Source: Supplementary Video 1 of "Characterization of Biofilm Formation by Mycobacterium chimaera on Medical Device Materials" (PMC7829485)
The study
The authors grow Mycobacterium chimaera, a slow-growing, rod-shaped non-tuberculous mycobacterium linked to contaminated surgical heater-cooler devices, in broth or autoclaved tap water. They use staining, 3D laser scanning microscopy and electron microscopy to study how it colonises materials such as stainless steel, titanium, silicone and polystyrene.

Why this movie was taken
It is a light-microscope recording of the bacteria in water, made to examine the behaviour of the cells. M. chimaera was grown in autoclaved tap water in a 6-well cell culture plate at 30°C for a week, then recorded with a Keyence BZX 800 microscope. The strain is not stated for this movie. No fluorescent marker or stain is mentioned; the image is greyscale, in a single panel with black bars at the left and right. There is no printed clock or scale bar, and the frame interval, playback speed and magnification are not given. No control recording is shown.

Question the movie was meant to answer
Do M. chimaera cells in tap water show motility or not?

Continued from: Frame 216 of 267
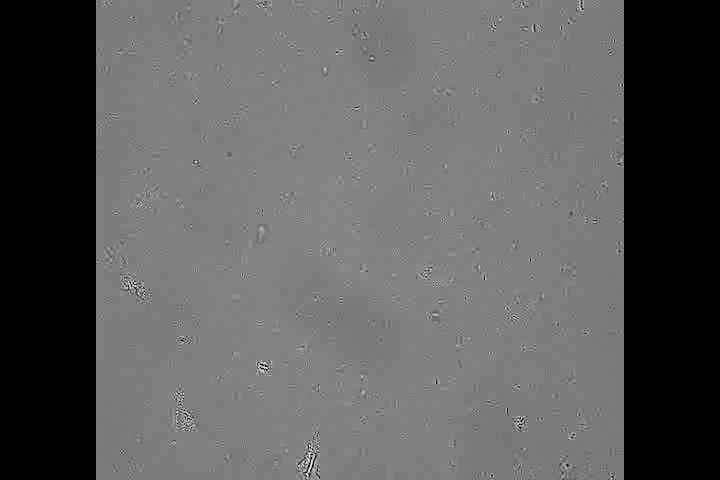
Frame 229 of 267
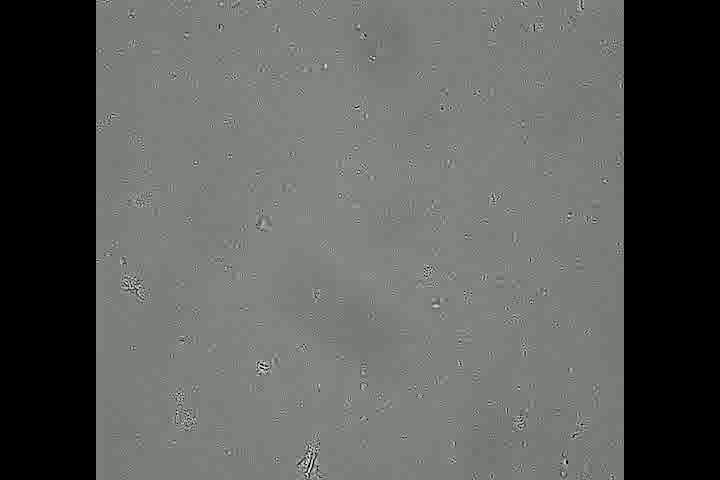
The loose mycobacteria are still drifting passively on the slow current, and none swims. The blurred disc, probably a cell or pair above the focal plane, moves a little over half a compact-clump width farther from that clump. The small elongated group right of the shaded central area goes at least as far on a nearly parallel course. About half of each path is covered in small, even steps between picture refreshes. The bright speck in the upper field and another between it and the central area take similar headings but travel less far.

A darker speck near that second one barely moves. Neighbouring cells at such different speeds fit different heights above the plastic, although depth is not measured here. The group keeping pace with the disc suggests that it too is unattached.

The main clumps stay fixed, as attached aggregates would. The disc's angular outline appears only at the closing refresh, so it does not show a pair separating. The faint rods' jiggling remains untested.

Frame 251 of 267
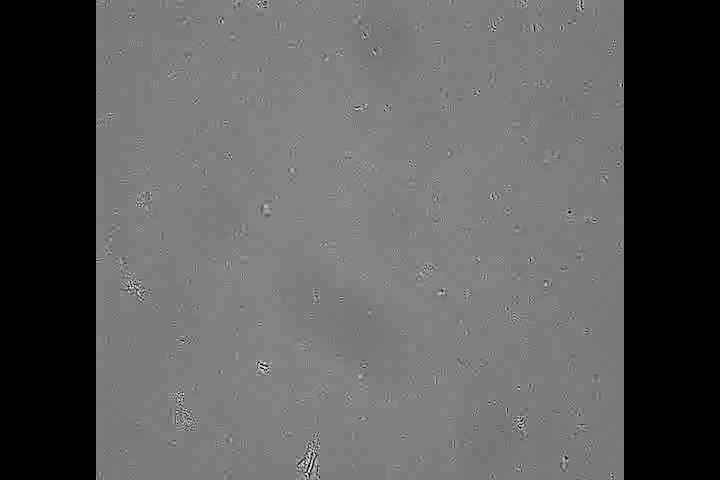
The loose mycobacteria are still being carried passively on the slow current, and none swims. The blurred disc, probably a cell or pair above the focal plane, moves a little under one compact-clump width farther from that clump. This interval spans nearly twice as many frames as most earlier ones, so its pace is about unchanged. The disc advances in even steps before, through and after a picture refresh partway along.

The small elongated group right of the shaded central area travels somewhat less far on a similar heading, and two bright specks in the upper field cover roughly half to two thirds of the disc's distance. A speck beyond the disc, traceable only after the refresh, also seems to creep the same way. Widely separated cells keeping parallel courses without turns or bursts again favour flow over self-propulsion.

The darker speck beside one of the upper specks and the main clumps stay put, as attached cells would. The disc looks more compact after the refresh, perhaps from redrawing, so a change in its depth cannot be inferred. The faint rods' jiggling remains untested.

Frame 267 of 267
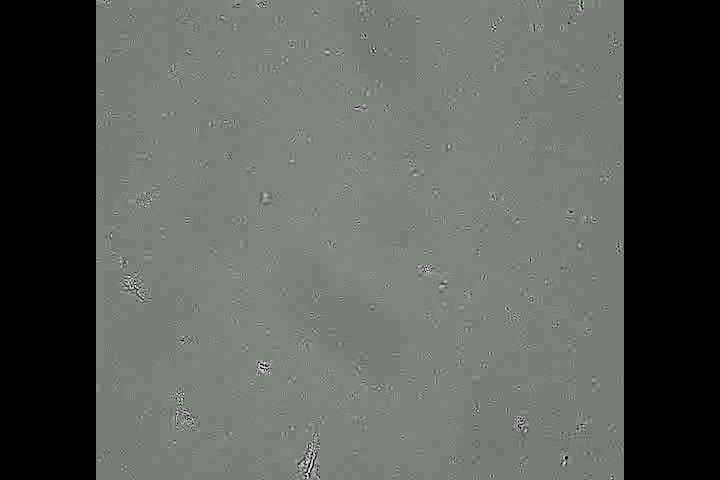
The loose mycobacteria are still being carried passively as the recording ends, and no recognisable cell swims. The blurred disc, probably a cell or pair above the focal plane, moves about 0.7 of a compact-clump width farther from that clump, in small, even steps throughout. The small elongated group right of the shaded central area goes roughly two thirds as far on a similar heading, and the bright speck in the upper field a little over half as far. A number of other isolated specks shift the same way, while most of the clumps still in view stay fixed, as attached aggregates would.

Taken together, the movie favours non-motility: most aggregates and many cells stay put, while the rest have drifted roughly in parallel from the first frames on, with the largest aggregate creeping out of view behind them. This fits mycobacteria's general lack of flagella, with a weak current probably doing the carrying. The faint rods that return with the last refresh have no traceable paths, so brief or weak self-movement, and their Brownian jiggling, cannot be excluded. Nor does the drift show whether cells are alive.

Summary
After a week in tap water, *Mycobacterium chimaera* is present as scattered short rods and a minority of clumps. Its waxy mycolic-acid envelope, known from other work, probably holds clump members together and to the plastic. No clock is shown, so times are frame numbers.

From the first frames, suspended cells across the whole field drift slowly one way, while many sharp rods and at least six clumps stay fixed to frame 267. A blurred disc, probably a cell or small group above the focal plane, moves about twelve to thirteen compact-clump widths between frames 1 and 267 on a nearly straight path, slowing by about a quarter. A bright speck in the upper field covers a little under half that distance. A small elongated group, traceable from about frame 49, moves about three quarters as fast as the disc. The largest aggregate, at the field's edge, creeps the same way far more slowly and is out of view by about frame 205. A weak current, slower near the plastic, best explains this. No division or biofilm growth could be seen.

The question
The movie answers partly, and favours non-motility. No recognisable cell darts, turns back or takes an independent course. In the sharp opening (frames 1–9), 142 of 144 clearly moving cells head within 45 degrees of the common course and none goes the opposite way. In later intervals nearly all trackable moving specks share that heading, at unequal speeds, as passive transport predicts. The fixed clumps show that the plate is not moving.

The answer is not complete. After frame 12, compression erases or redraws most faint rods, so weak or brief self-movement cannot be judged. Slight sideways wander of drifting cells in the opening is probably Brownian, but image loss may add to it. The time scale is unknown, no killed-cell or motile control is shown, and cell viability was not tested.

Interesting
Attached and loose cells coexist. Stationary clumps and drifting cells could represent biofilm seeds and a dispersing fraction. I am confident of the two behaviours, but less so of their role. Uncompressed focal stacks, gentle rinsing and live/dead staining would test it, with killed cells and tracer beads showing whether the drift is purely flow.

Aggregates can travel as units. The largest slides past attached cells that stay behind, the mid-field clump creeps nearly one compact-clump width between frames 1 and 267, and the small elongated group drifts without clearly breaking up. Loosely held aggregates could then seed new surfaces. Confidence is good for the movement and low for the seeding; tracking under controlled flow would test it.

The large elongated clump contains roughly parallel strands and never moves. These could be cords, as some mycobacteria form, or cells lining a scratch or fibre. Confidence is low; acid-fast staining and electron microscopy would distinguish them.

